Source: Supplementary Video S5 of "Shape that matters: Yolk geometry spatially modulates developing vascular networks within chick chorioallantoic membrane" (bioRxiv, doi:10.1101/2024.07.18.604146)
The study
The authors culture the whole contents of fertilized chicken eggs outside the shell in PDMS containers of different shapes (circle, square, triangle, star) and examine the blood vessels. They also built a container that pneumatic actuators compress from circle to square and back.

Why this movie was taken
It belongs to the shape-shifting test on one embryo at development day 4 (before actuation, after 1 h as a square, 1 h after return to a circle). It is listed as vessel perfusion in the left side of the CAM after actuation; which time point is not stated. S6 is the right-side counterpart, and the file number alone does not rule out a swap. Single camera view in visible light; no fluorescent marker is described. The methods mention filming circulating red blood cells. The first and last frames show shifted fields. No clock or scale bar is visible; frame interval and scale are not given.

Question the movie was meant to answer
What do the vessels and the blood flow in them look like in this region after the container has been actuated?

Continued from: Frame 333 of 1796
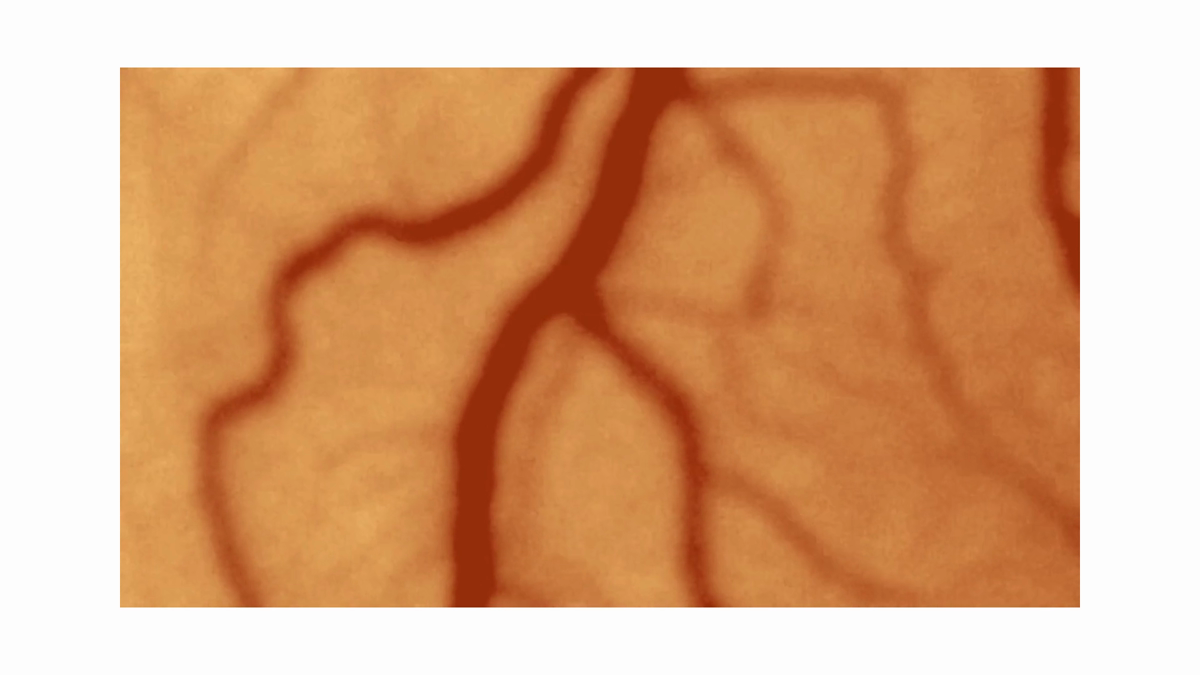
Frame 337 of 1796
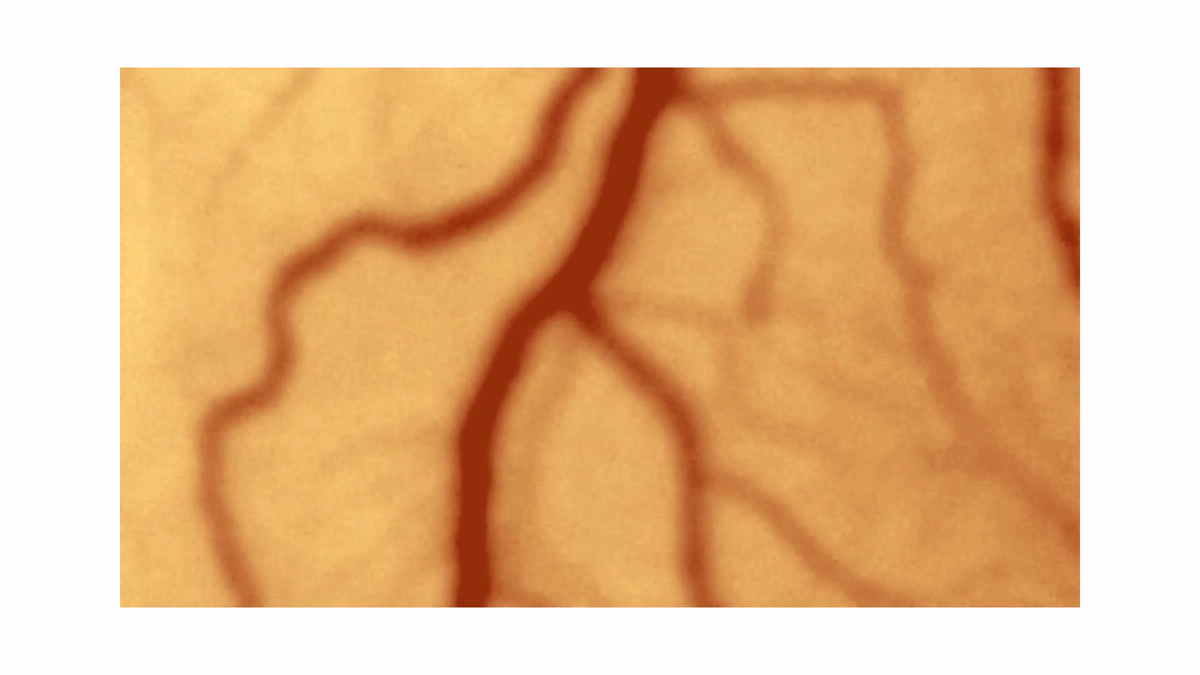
The vessels show no visible response: their courses, forks and spacing hold while blood and tissue brighten together, continuing the exposure change. The thinner-looking winding branch and narrower daughter are therefore not evidence of constriction or blood loss.

With less saturation, differences in blood depth become easier to compare. The trunk and broad daughter remain darkest, as expected if they hold the deepest blood columns, while the narrower daughter and winding branch pale. The winding branch also alternates between paler and darker stretches along its bends, so I should not have called its paling simply progressive. It probably undulates in depth or varies in calibre; clustered red cells are possible, but no dark patch is seen travelling along it.

The short fine branch keeps a dark tip, and its link to the faint branch from the lower fork is less clear. A dive into deeper tissue remains as plausible as a loop, since overexposure could hide a thin connection. Blood movement cannot be followed in this soft view.

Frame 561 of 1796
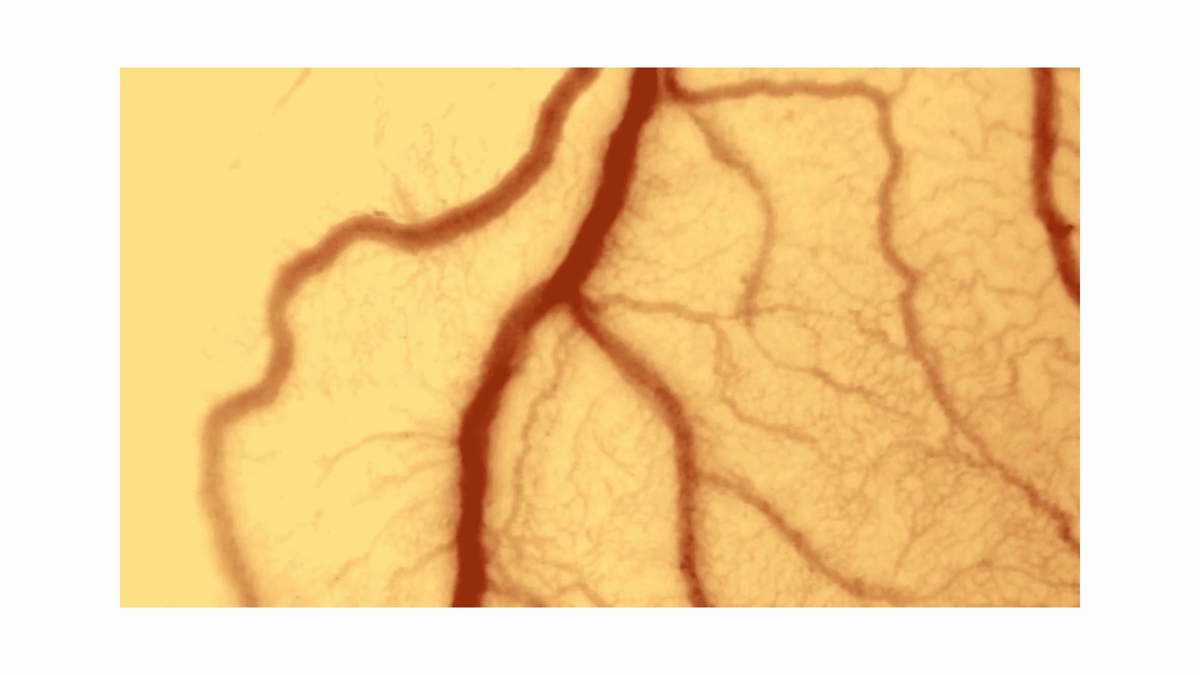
The vascular bed proves to hold a dense, blood-containing capillary plexus between its large vessels, and blood is moving in it and around it. The mesh did not fill or sprout: every vessel first blurs, then sharpens together along unchanged courses, so refocusing reveals it. This mesh provides the large surface for exchange, and its survival suggests that actuation left no widespread loss of small vessels here.

Once the view sharpens, the grain in the blood can be followed. The winding branch and angled side branch carry it toward the trunk, and the faint vessel at the lower fork and the winding companion beside the broad daughter carry it toward that fork, so all four behave as veins. The slender branch carries blood away from the trunk, and the narrower daughter's side branch carries it away from that daughter, as arteries do.

The slender branch's blunt tip resolves into a vessel that reaches the faint vessel and appears to continue past it. With blood running opposite ways relative to the trunk, an artery crossing a vein is likelier than the loop or dive I proposed. The winding branch's far end stays soft while the mesh is sharp, so it probably lies at another depth.

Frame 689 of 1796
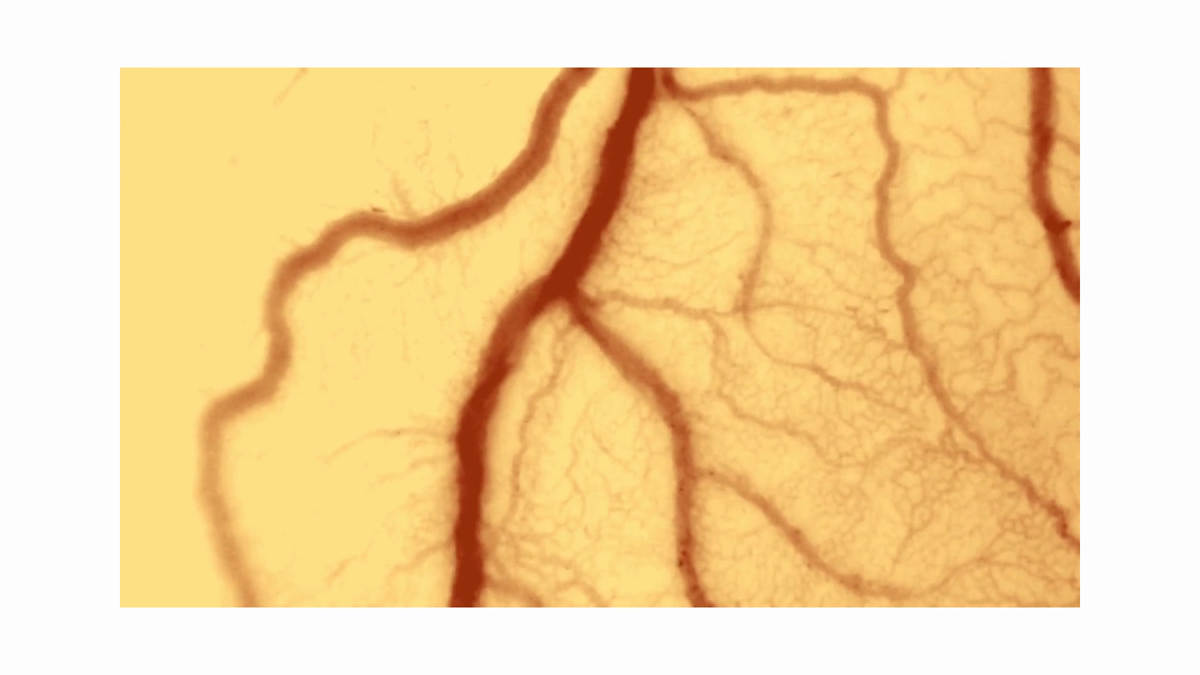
Blood keeps moving through a steady network: the vessels hold their courses, junctions and calibre, so nothing here indicates delayed spasm, draining or leakage. The winding branch, angled side branch, companion and faint vessel still carry blood toward the trunk or its lower fork, while the narrower daughter's side branch carries it away. The whole bed shifts slightly, and the capillary plexus stays blood-filled throughout.

The trunk and broad daughter are fringed with short fine twigs, many of which seem to end at the vessel wall. A fringe alone cannot name the trunk a vein, because the larger branches around it carry blood both inward and outward; an artery and a vein running together in the trunk would explain both.

The broad daughter's blood is paler just past the fork and darker farther on. The paler stretch stays in place, so it is not a passing plug of plasma; a shallower vessel, or a second vessel overlapping it farther on, would both hold such a border still. Dark points in the narrower daughter also do not travel, and could be vessels entering end-on or particles on the surface.

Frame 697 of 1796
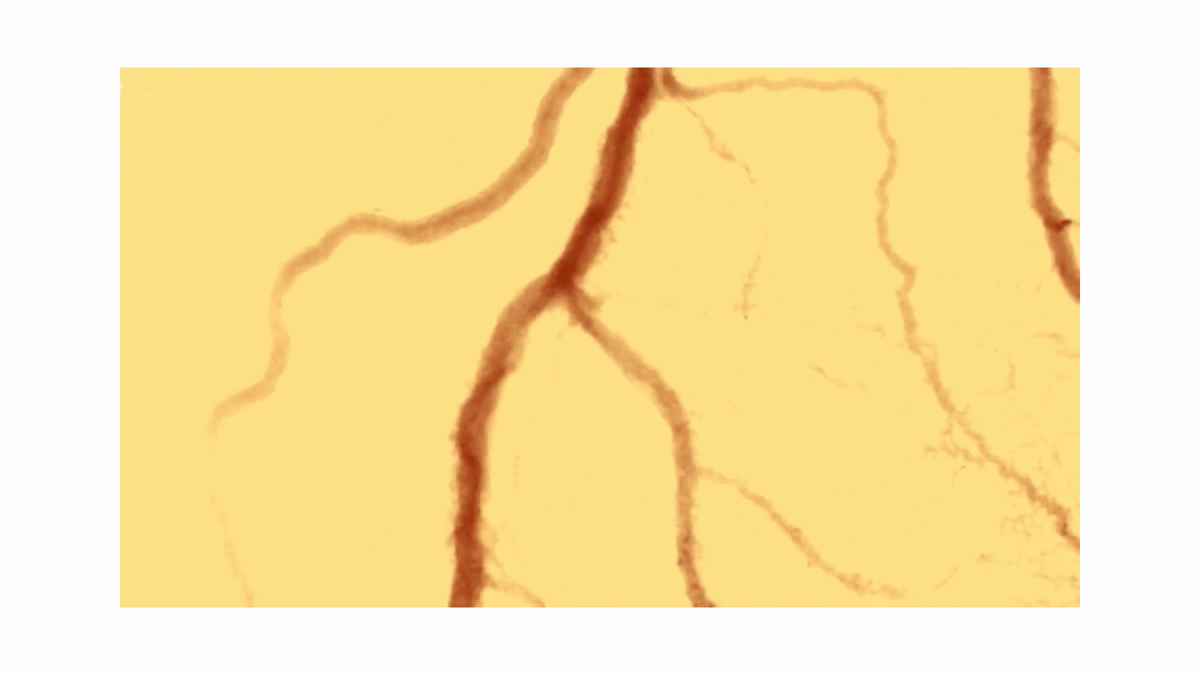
The capillary plexus disappears from view over this short interval, but it has probably not emptied. Tissue and vessels brighten together in step with vessel size: the mesh fades first, then the companion vessel and the faint and slender vessels, then the far winding branch, while every course stays fixed. A real perfusion failure would be unlikely to follow optical thickness so neatly. The slimmer trunk is again not constriction.

The brighter exposure opens up the trunk, which no longer looks like one uniform tube. A darker diagonal crosses it just before the lower fork, with paler blood on either side, and the broad daughter starts pale and darkens again where another band slants across it. Light passing through two overlapping blood columns would give just this pattern, so the trunk and broad daughter probably each contain two vessels running together and crossing over. A single vessel of varying depth is less likely but possible. Short stubs remain on the trunk wall after their outer parts fade. The interval is too short to follow the blood itself.

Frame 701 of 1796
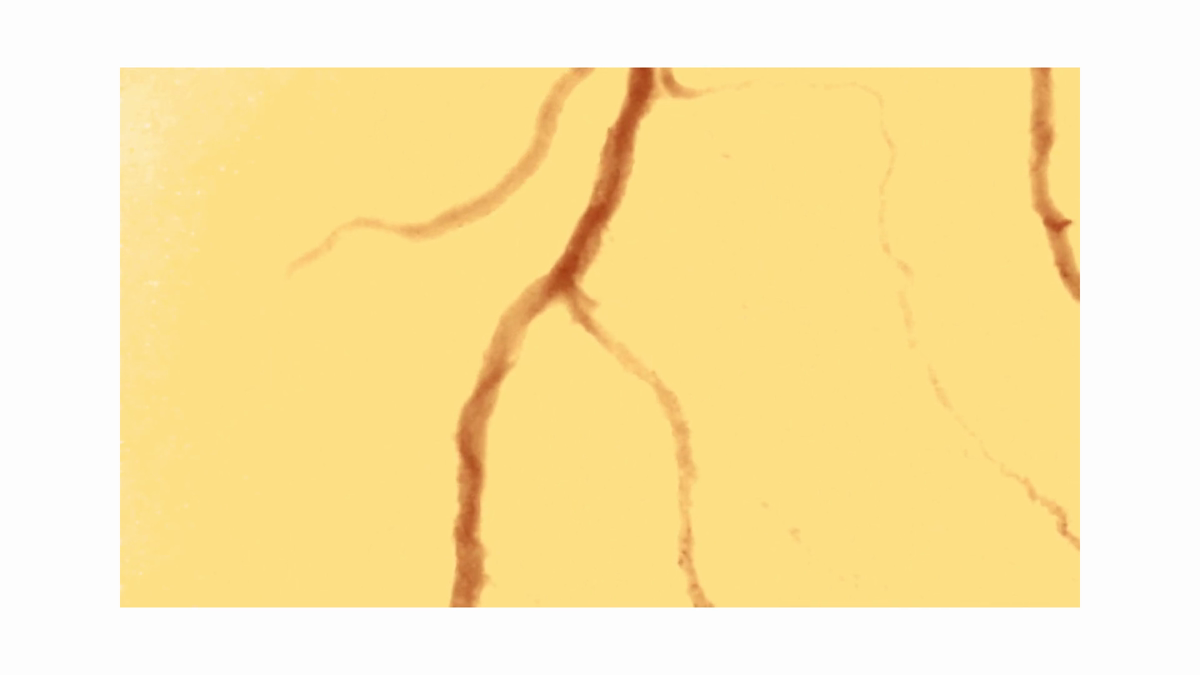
The vessels keep their blood, forks and courses while the brightening continues, so nothing here indicates failing perfusion. The losses again follow blood depth: the far winding branch, much of the angled side branch and the last mesh vessels drop out, and the narrower daughter pales, while the trunk persists.

The angled side branch is dark at its root, nearly lost along its middle, then reappears where it widens. More blood there fits another vessel joining it, modestly supporting the convergence, although lighting is also less intense on that side.

Inside the broad daughter, a darker streak slants from one wall toward the other beyond the pale stretch and stays put, and a similar dark diagonal crosses the trunk just above the fork. Two vessels crossing over each other explain both most simply, since blood absorbs twice where they overlap. An artery paired with its vein would make sense here, because neighbouring branches carry blood in opposite directions; a twist or flattening of one vessel is harder to fit to two such crossings. Blood movement cannot be followed in so few frames.

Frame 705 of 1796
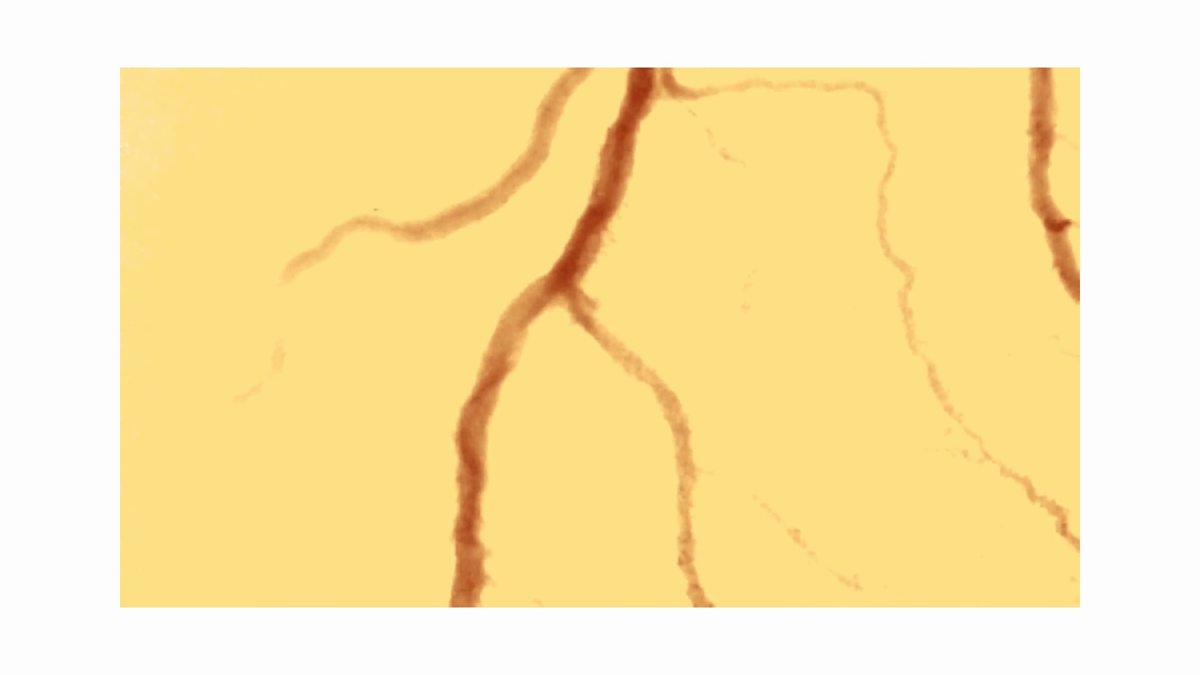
The fine vessels prove to have kept their blood: they reappear along their old courses as tissue and blood darken slightly together. The angled side branch regains its middle first, then segments of the far winding branch and scattered twigs return. That roughly reverses the order in which they were lost, as expected if exposure rather than perfusion had hidden them. Actual refilling would more likely advance from a feeding vessel. The trunk's slight thickening is likewise not dilation.

The angled side branch is now continuous, faint along its middle and darker where it widens, and small twigs return beside that widening. This again modestly favours the convergence I proposed.

A paler strip runs along the trunk wall on the narrower daughter's side, just before the fork, beside the dark diagonal. If two vessels cross here, the strip is where only one of them lies in the light path and the diagonal is where they are stacked. A shallower edge of one vessel is still possible, but it would not by itself explain the diagonal. Too few frames pass here to follow the blood.

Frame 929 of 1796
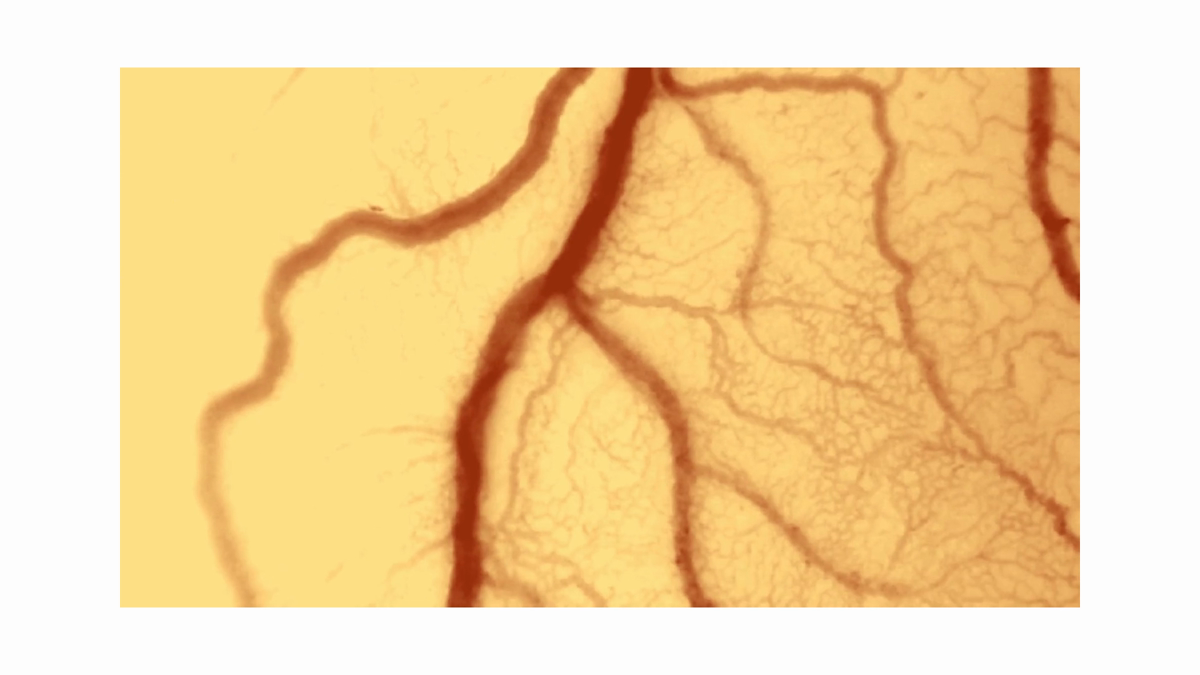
Blood is circulating through the whole bed, pulsing with what is probably the heartbeat. The mesh, far winding branch and companion return early on their old courses as tissue and blood darken together, then hold steady, so this is restored exposure, not reperfusion. The bed then gives a small nudge about every 37 frames, with a quick deflection and slow return.

The grain in the blood shows the circuit. The second large vessel, slender branch and narrower daughter's side branch carry blood away from the trunk's wide end, as arteries. Blood crosses the coarse mesh from the second large vessel's side into the angled side branch, which drains toward the trunk with the winding branch, faint vessel and companion, as veins. In both daughters, opposite streams run side by side, outward along one wall and inward along the other: artery and vein travel together, so the trunk is probably such a pair and not a lone vein.

The mesh is a tight honeycomb beyond the narrower daughter and coarser toward the second large vessel. In the chick yolk sac, flow prunes and fuses a honeycomb into such channels, so these areas may be at different stages, or at different depths.

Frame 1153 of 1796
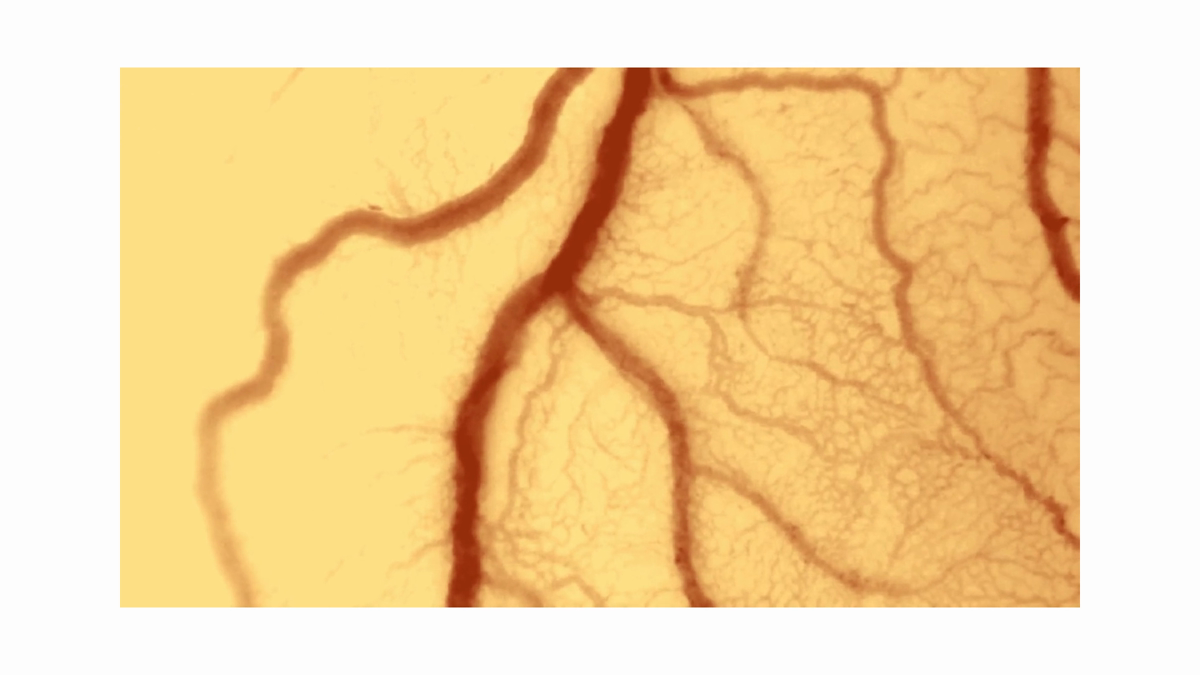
Blood flow continues in the same pattern through a network of stable calibre. Brightness is nearly constant here, and the trunk, narrower daughter and winding branch keep their widths to within a few per cent, which is good evidence against spasm or dilation. Veins still empty toward the trunk and arteries still lead away from it, with opposite streams side by side in the narrower daughter.

The bed does pulse: it is nudged by about a fortieth of the trunk's width every 37 frames or so, again and again, and blood in the vessels speeds and slows in the same rhythm. That regularity points to the heart rather than to amnion movement or drift. In one such beat, blood in the winding branch travels about one and a half to two of that vessel's widths, though this estimate favours the slower cells near the wall.

The slanting border between paler and darker blood in the broad daughter stays put, as expected where artery and vein overlap. The dark points in the narrower daughter also stay fixed while blood moves past them, so they are structures or particles, not drifting cell clumps.

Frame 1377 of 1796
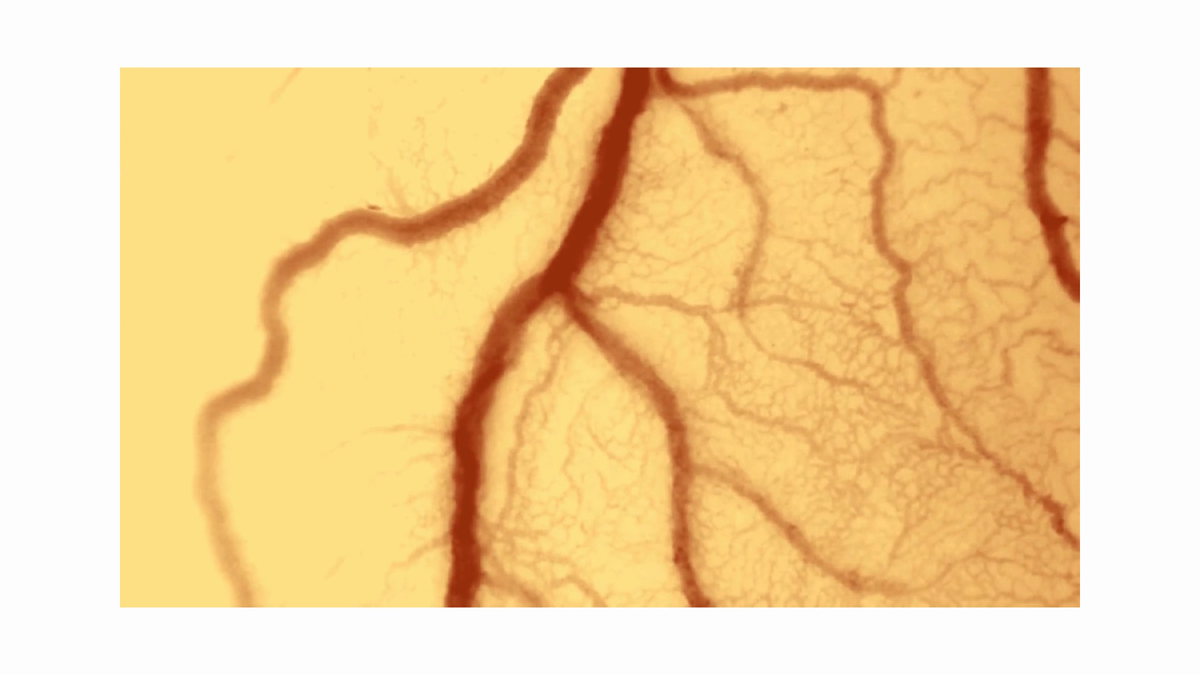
The vascular bed stays in steady, pulsatile flow: the trunk, both daughters, the winding branch and the capillary plexus keep their calibre and blood content, and blood keeps moving in the same direction in each vessel that can be read. Any delayed response to actuation, such as spasm, draining or leakage, is still absent, and the regular beat continues.

The slender branch and the faint vessel from the lower fork do not form a loop. Blood in the slender branch runs away from the trunk and goes on beyond the meeting point, while blood in the faint vessel runs toward the fork on both sides of it. The spot where they meet is darker than either, as two stacked blood columns would be. An artery is crossing a vein; this matters because a direct join there would let blood bypass the capillaries, although a small connection hidden in the overlap cannot be excluded.

The dark points in the narrower daughter keep their places, with only brief changes in contrast, so they remain fixed structures. The pale-to-dark border in the broad daughter also holds.

